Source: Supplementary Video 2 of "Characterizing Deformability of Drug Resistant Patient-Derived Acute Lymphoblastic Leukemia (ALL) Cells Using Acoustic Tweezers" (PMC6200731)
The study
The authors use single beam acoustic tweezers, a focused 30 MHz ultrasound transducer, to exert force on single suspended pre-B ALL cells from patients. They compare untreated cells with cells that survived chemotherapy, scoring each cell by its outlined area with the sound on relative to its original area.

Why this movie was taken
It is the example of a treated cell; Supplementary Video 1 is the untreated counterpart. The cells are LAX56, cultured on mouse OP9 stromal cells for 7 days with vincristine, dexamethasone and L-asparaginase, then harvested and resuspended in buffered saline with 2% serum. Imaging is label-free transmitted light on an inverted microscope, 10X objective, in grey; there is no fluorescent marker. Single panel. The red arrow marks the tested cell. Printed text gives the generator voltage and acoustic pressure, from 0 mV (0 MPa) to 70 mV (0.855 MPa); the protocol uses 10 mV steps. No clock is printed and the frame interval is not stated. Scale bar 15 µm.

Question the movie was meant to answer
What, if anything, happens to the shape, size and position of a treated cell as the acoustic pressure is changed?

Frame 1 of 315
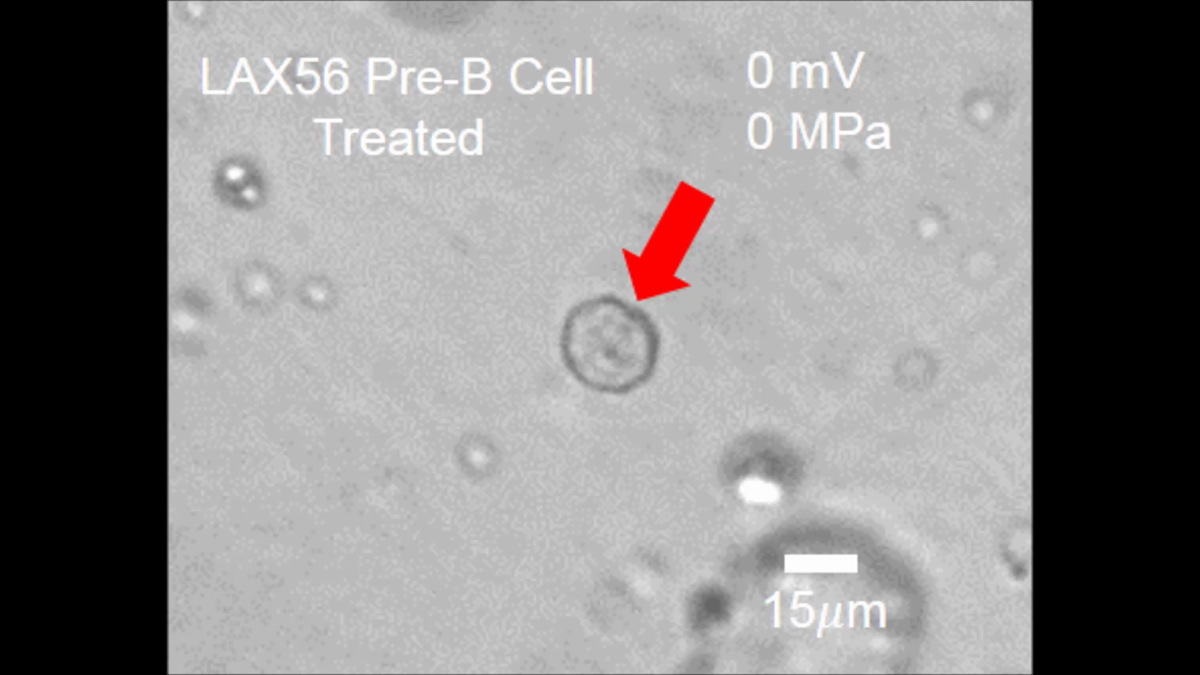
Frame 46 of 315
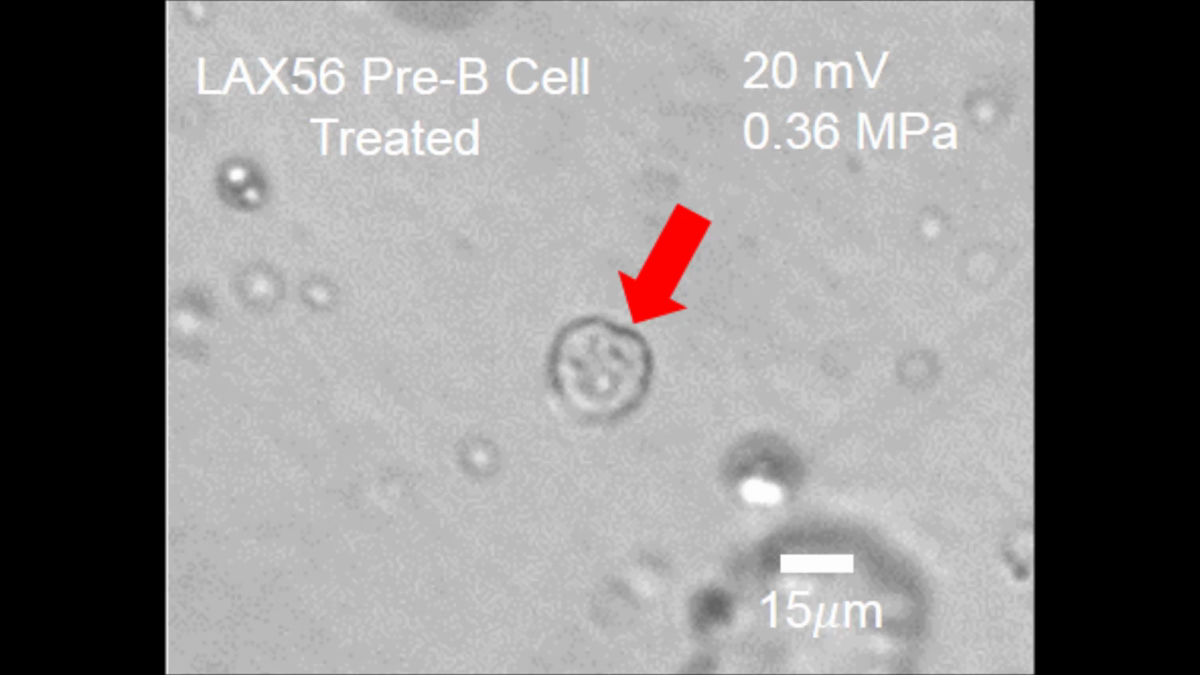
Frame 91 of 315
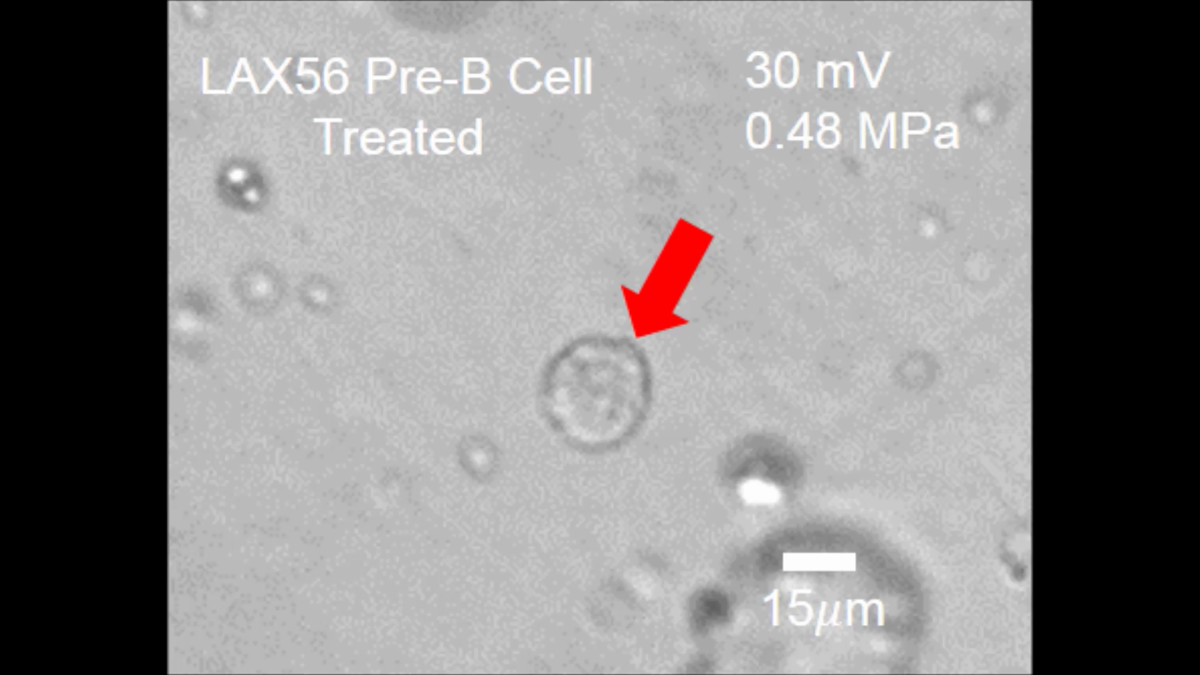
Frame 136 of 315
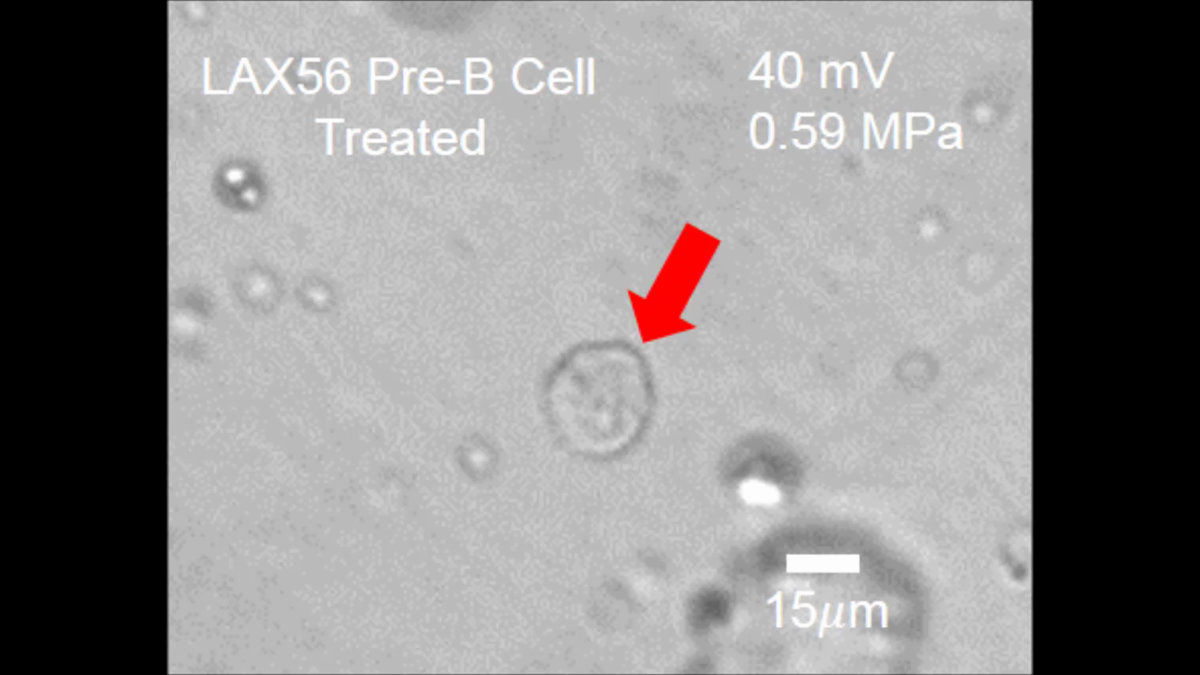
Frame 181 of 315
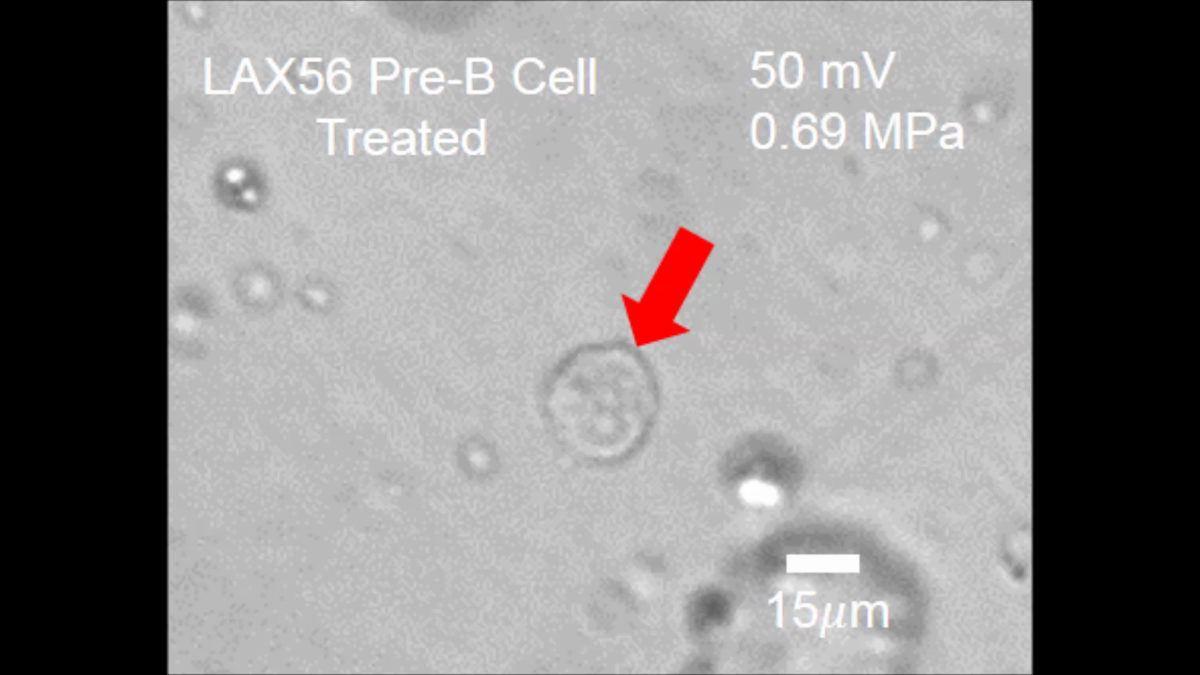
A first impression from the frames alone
The cell enlarges and pales together while staying nearly round: it could be swelling and not only flattening. Seen: the outline grows at every step, to roughly 75-85% above resting area at 0.855 MPa, while the rim and mottling lose contrast and the shape stays broadly round without a bleb. The notes read this as flattening or a height change. A third reading is water entry through an acoustically leaky membrane. Established: focused ultrasound can permeabilise membranes, and swelling dilutes cytoplasm and lowers its refractive contrast. Inference: if the cell stayed a sphere, this area gain would mean about 2.3-2.5 times the volume, a large demand on membrane reserve, so flattening remains the more economical reading. The two readings differ biologically, because swelling would report membrane damage or failed volume control and not cortical softness. A top-view area score cannot separate them.

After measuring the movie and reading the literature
Squeezed leukaemia cell widens and pales: probably flattening
One drug-treated leukaemia cell held under a focused sound beam looks about 1.7 to 1.8 times larger in area and much paler at the highest pressure, and its seven still pictures cannot tell flattening from swelling, though flattening is the more plausible reading.

The tests that would decide this question (cell height, a dye that enters only leaky cells, a picture after the sound stops) do not exist for this cell. The cause therefore stays untested. What can be checked is one treated cell in seven frozen pictures.

On those pictures the description holds. The outline grows at six of six steps, to 1.74 times by its outer edge and 1.84 by its dark rim; the authors print 1.66. The last three steps are less sure, because the lower-left rim nearly vanishes. The rim fades from 51 to 20 grey levels, though the interior mottling first strengthens before it weakens. Debris in the field and the scale bar stay constant. The one untreated cell grows 11% and does not pale, but it was imaged at a different focus.

Does paling with growth point to swelling? No. With dry matter conserved, a flattened cell and a swollen sphere of the same width delay light identically in a thin-object model. The measured fade, to 0.39, is stronger than all eight cases of my first simulation, but falls within a wider sweep (45 of 120 cases). Constant dry mass is thus allowed, and some loss of contents is not excluded.

Could it be focus alone? A wider sweep corrected my first answer: 21 of 420 settings imitate the growth, all at 60-100 um defocus. Such defocus gives a simulated rim 4.2-6.6 um wide; the real rim stays 2.2-2.5 um at all seven settings. I reject it, given the assumed optics.

Flattening is favoured on plausibility. It needs 12-17% more membrane, against 66-84% and over twice the volume for swelling. The beam presses from above, and the authors speak of axial compression. Two related studies found calcein retained at 1.0 MPa, in other cells and at 50 MHz. The response to pressure does not discriminate, being close to linear. I put flattening at about 80%.

Two facts keep the alternative open. Only about 8% of treated LAX56 cells were viable before trapping, and this cell lies far above its group mean of 0.246. Ultrasound can open membranes, though shown at much higher frequency and simulated pressures up to 5.6 MPa.

The area gain is printed in Fig. 1D and the paling is visible there. The nearest paper already models constant-volume flattening and admits ignoring membrane permeability. What is left is a caution about reading area as softness.

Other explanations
1. Water entry through an acoustically leaky membrane, cell staying spherical: about 8% as the main cause. For: microbubble-free focused ultrasound can admit dyes (PMC4740885: above 150 MHz, simulated pressure up to 5.6 MPa); only about 8% of treated LAX56 cells were viable before trapping (Fig. 1B). Against: at most 0.855 MPa, 1% duty, 30 MHz, buffered saline; calcein kept in sister assays; large membrane demand. Untested here.

2. Flattening plus some leak or loss of contents: about 8%. Fits the slightly strong fade, as does a small focus shift.

3. Outline growth produced by defocus alone: about 2%. My first simulation (to 40 um) suggested this could not work. The wider sweep went against that: 21 of 420 settings give a ring of 12 um or more with weak halo, all at 60-100 um defocus. But in the 24 cases where rim width was simulated at 60-90 um the rim is 4.2-6.6 um wide, whereas the real rim stays 2.2-2.5 um at all 7 settings. So rejected on rim width, within the assumed optics. Survival of internal granules did not discriminate.

4. Zoom, exposure or compression artefact: about 1%.

The remaining 1% is unassigned.

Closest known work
Nearest: PMC9046201 (opened, passages). Models a spherical cell flattening at constant volume under acoustic tweezers, states that this ignores membrane permeability, and says area is not directly proportional to pressure. Same caution about the area score; different cells, swelling not tested.

PMC6200731 (source, opened): same cell and area gain; paling and volume not discussed.

PMC8433385 (opened, passages): area rises with pressure to 1.0 MPa in breast cancer cells; calcein shows no significant effect. Bursting used a 70 MHz drive.

PMC7281163 (opened, passages): calcein unchanged after 1 min at 1.0 MPa (1.012 and 1.020).

PMC4740885 (opened, passages): above 150 MHz pulses admit calcium, propidium iodide and dextran; simulated pressure up to 5.6 MPa.

Left as new: only the remark that rim paling, visible in 1 of 1 treated cell, cannot separate flattening from swelling. That is a caution, not a biological finding.

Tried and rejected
- Dark-ridge tracking failed on the control cell (it cut inside the bright spot, x0.90-1.06); the outer-edge tracker gives x1.11 against the paper's 1.159.
- Paling as a test of swelling: rejected, the two are identical at constant dry mass.
- My earlier statement that defocus cannot move the ring beyond 10.8 um held only to 40 um and is withdrawn; defocus is now rejected on rim width.
- My earlier argument that a levelling response disfavours swelling is withdrawn as weak: the curve is near linear in pressure.
- Granule survival as a focus test: did not discriminate.
- Creep within a step: impossible, frames are frozen copies.
- Searches for acoustic cell flattening and for ultrasound-induced swelling gave no direct match, which is not proof of absence.

